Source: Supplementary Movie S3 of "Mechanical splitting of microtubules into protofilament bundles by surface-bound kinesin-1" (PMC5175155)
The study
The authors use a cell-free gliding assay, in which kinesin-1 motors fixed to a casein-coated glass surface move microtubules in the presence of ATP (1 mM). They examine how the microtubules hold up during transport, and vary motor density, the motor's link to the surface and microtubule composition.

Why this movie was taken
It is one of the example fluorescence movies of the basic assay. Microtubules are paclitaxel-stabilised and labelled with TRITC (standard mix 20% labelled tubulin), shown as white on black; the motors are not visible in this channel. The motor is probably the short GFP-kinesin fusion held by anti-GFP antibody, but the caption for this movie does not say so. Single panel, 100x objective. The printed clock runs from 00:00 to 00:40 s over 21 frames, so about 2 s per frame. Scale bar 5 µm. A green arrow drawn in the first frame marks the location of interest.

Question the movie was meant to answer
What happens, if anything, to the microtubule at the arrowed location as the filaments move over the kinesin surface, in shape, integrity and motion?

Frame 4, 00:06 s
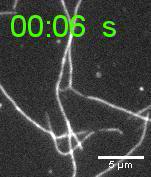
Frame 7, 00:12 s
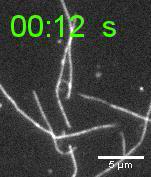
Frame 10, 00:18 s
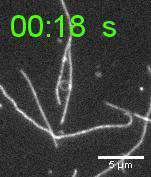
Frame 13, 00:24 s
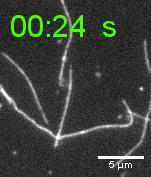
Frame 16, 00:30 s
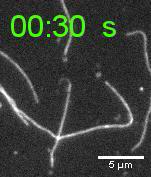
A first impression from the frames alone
The peeled strand forms a micrometre-scale ring and its free end seems to travel round it. Seen: the strand runs straight to the neighbour at 4-6 s, curls back and closes into a ring about 1 µm across by 10-12 s. From 28 to 34 s the gap moves in order round the ring at roughly 0.3-0.4 µm/s in the original curling sense. Inference: motors still drive the bundle round a path set partly by its own curvature. The strand turns away from the parent, the direction expected for outward-curling protofilaments, although the ring is far wider than the tens-of-nanometres curls of free protofilaments. Earlier notes cite similar circling in other work, so it is not wholly new. Here a ring is seen being born and left in place.

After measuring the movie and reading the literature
Split microtubule strand curls into a circling ring
In one splitting event, a half-brightness strand split off a gliding microtubule curls into a ring about one micrometre wide and its free end is then followed for three frames round the curve, as the source paper already reports for such fragments.

Two limits come first. An angular test over frames 17-21 does not show steady rotation, and no ATP-free movie is available, so the motor as cause is untested here. What follows rests on one event of one in this movie.

At the arrowed kink a gliding microtubule splits lengthwise. One strand trails right and another is pushed left. Each carries roughly half the fluorescence of the intact filament: 242-330 against 530-548 before the split. The left strand emerges at 2-4 s and by 8 s has an upper arc as well as a lower one; the upper region turns from dark to clearly bright between frames 4 and 5. The diameter in frames 5-6 is 1.0-1.1 µm. Bright filaments cover both sides, so closure is inferred.

When those filaments leave, an open curved strand remains. Its free tip moves from the left, over the top, to the right in frames 16-18, at 0.30-0.36 µm/s (positions in a check, speeds calculated from them), in the sense in which the strand first curled. After that the object is a small patch near the resolution limit and its phase jumps irregularly. The reader's ordered rotation over 28-34 s is thus only partly shown.

The test can find rotation. In Movie S2 one larger C-shaped fragment turns the same way in 12 of 12 steps, 637 degrees in 24 s, about 0.29 µm/s. An unselected search of Movie S1 gave 26 tracks with only one consistent run, which chance could produce, so S1 does not decide. The S2 case and the matching speed favour motor-driven travel along a curved path over elastic recoil, and the authors report no motion or fragments without ATP.

The source paper already says this. It states that fragments commonly form small rings that continue to rotate, gives 270 ± 110 nm/s and half the parent's intensity, and shows rings over time in Fig. 1C, rings and curled fragments in Figs 2B and 3, loops forming at split points in Fig. S2 and the process in Fig. 5. The ring's size is also less surprising than the reader thought, since the paper cites a radius near 0.245 µm for taxol-stabilised protofilaments and measures 0.23 ± 0.2 µm for fragments. A later atomic force study saw single protofilaments glide without curling and refers to this paper for rings.

What remains is one clear example of a ring born at a mid-filament split, an ordinary instance of the paper's main result.

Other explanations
1. Passive elastic recoil after splitting, without motor drive: about 0.08. For: the strand is strongly curved, and there is no ATP-free control. Against: growth takes several seconds and the tip still moves 20 s after birth; the S2 fragment circles for 24 s.
2. Apparent rotation from the bright microtubule whose trailing end passes in frames 14-17: about 0.07. Against: by frame 17 that filament has left (trailing edge y about 101) while the curved strand remains and its tip moves on to frame 18.
3. Wobble, tightening or breakage of a loosely held fragment in frames 18-21: cannot be excluded for those frames, as the phase steps are irregular; it does not explain frames 16-18 well.
4. Drift or repeated frames: about 0.01; excluded by the fixed spot and frame differences.

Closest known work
Nearest: PMC5175155 (source, opened). Same: rings born at splits, continued rotation, speed, half intensity. Differs: this particular ring is not singled out. Left as new: only that individual example. It also cites gliding microtubules in arcs or small rings about 25 years earlier and a lattice-switching proposal by Ziebert and colleagues; those were not opened.
PMC5522458 (passages opened): high-speed atomic force microscopy of microtubules splitting into single protofilaments on kinesin. Same: splitting during gliding, slower fragments. Differs: single protofilaments did not curl; it cites the source for rings of bundles.
PMC10505170 (abstract opening only): segmented taxol microtubules on sinuous paths; no splitting or rings in the part read.

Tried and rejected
Fixed-centre angular kymograph for all frames: neighbouring filaments dominate until frame 16. Automatic circle search in frames 8-21: locks on filaments or beside the object, so only frame 5-6 diameters were kept. Whole-object phase in frames 17-21: depends on the centre and not monotonic, so it counts against steady rotation; the same measure worked on the larger S2 fragment. Left microtubule tip tracking failed. Automatic search in S1: 26 tracks, 1 with a consistent run, the rest mostly dots or irregular; inconclusive. Five literature searches found nothing closer than the source and PMC5522458.

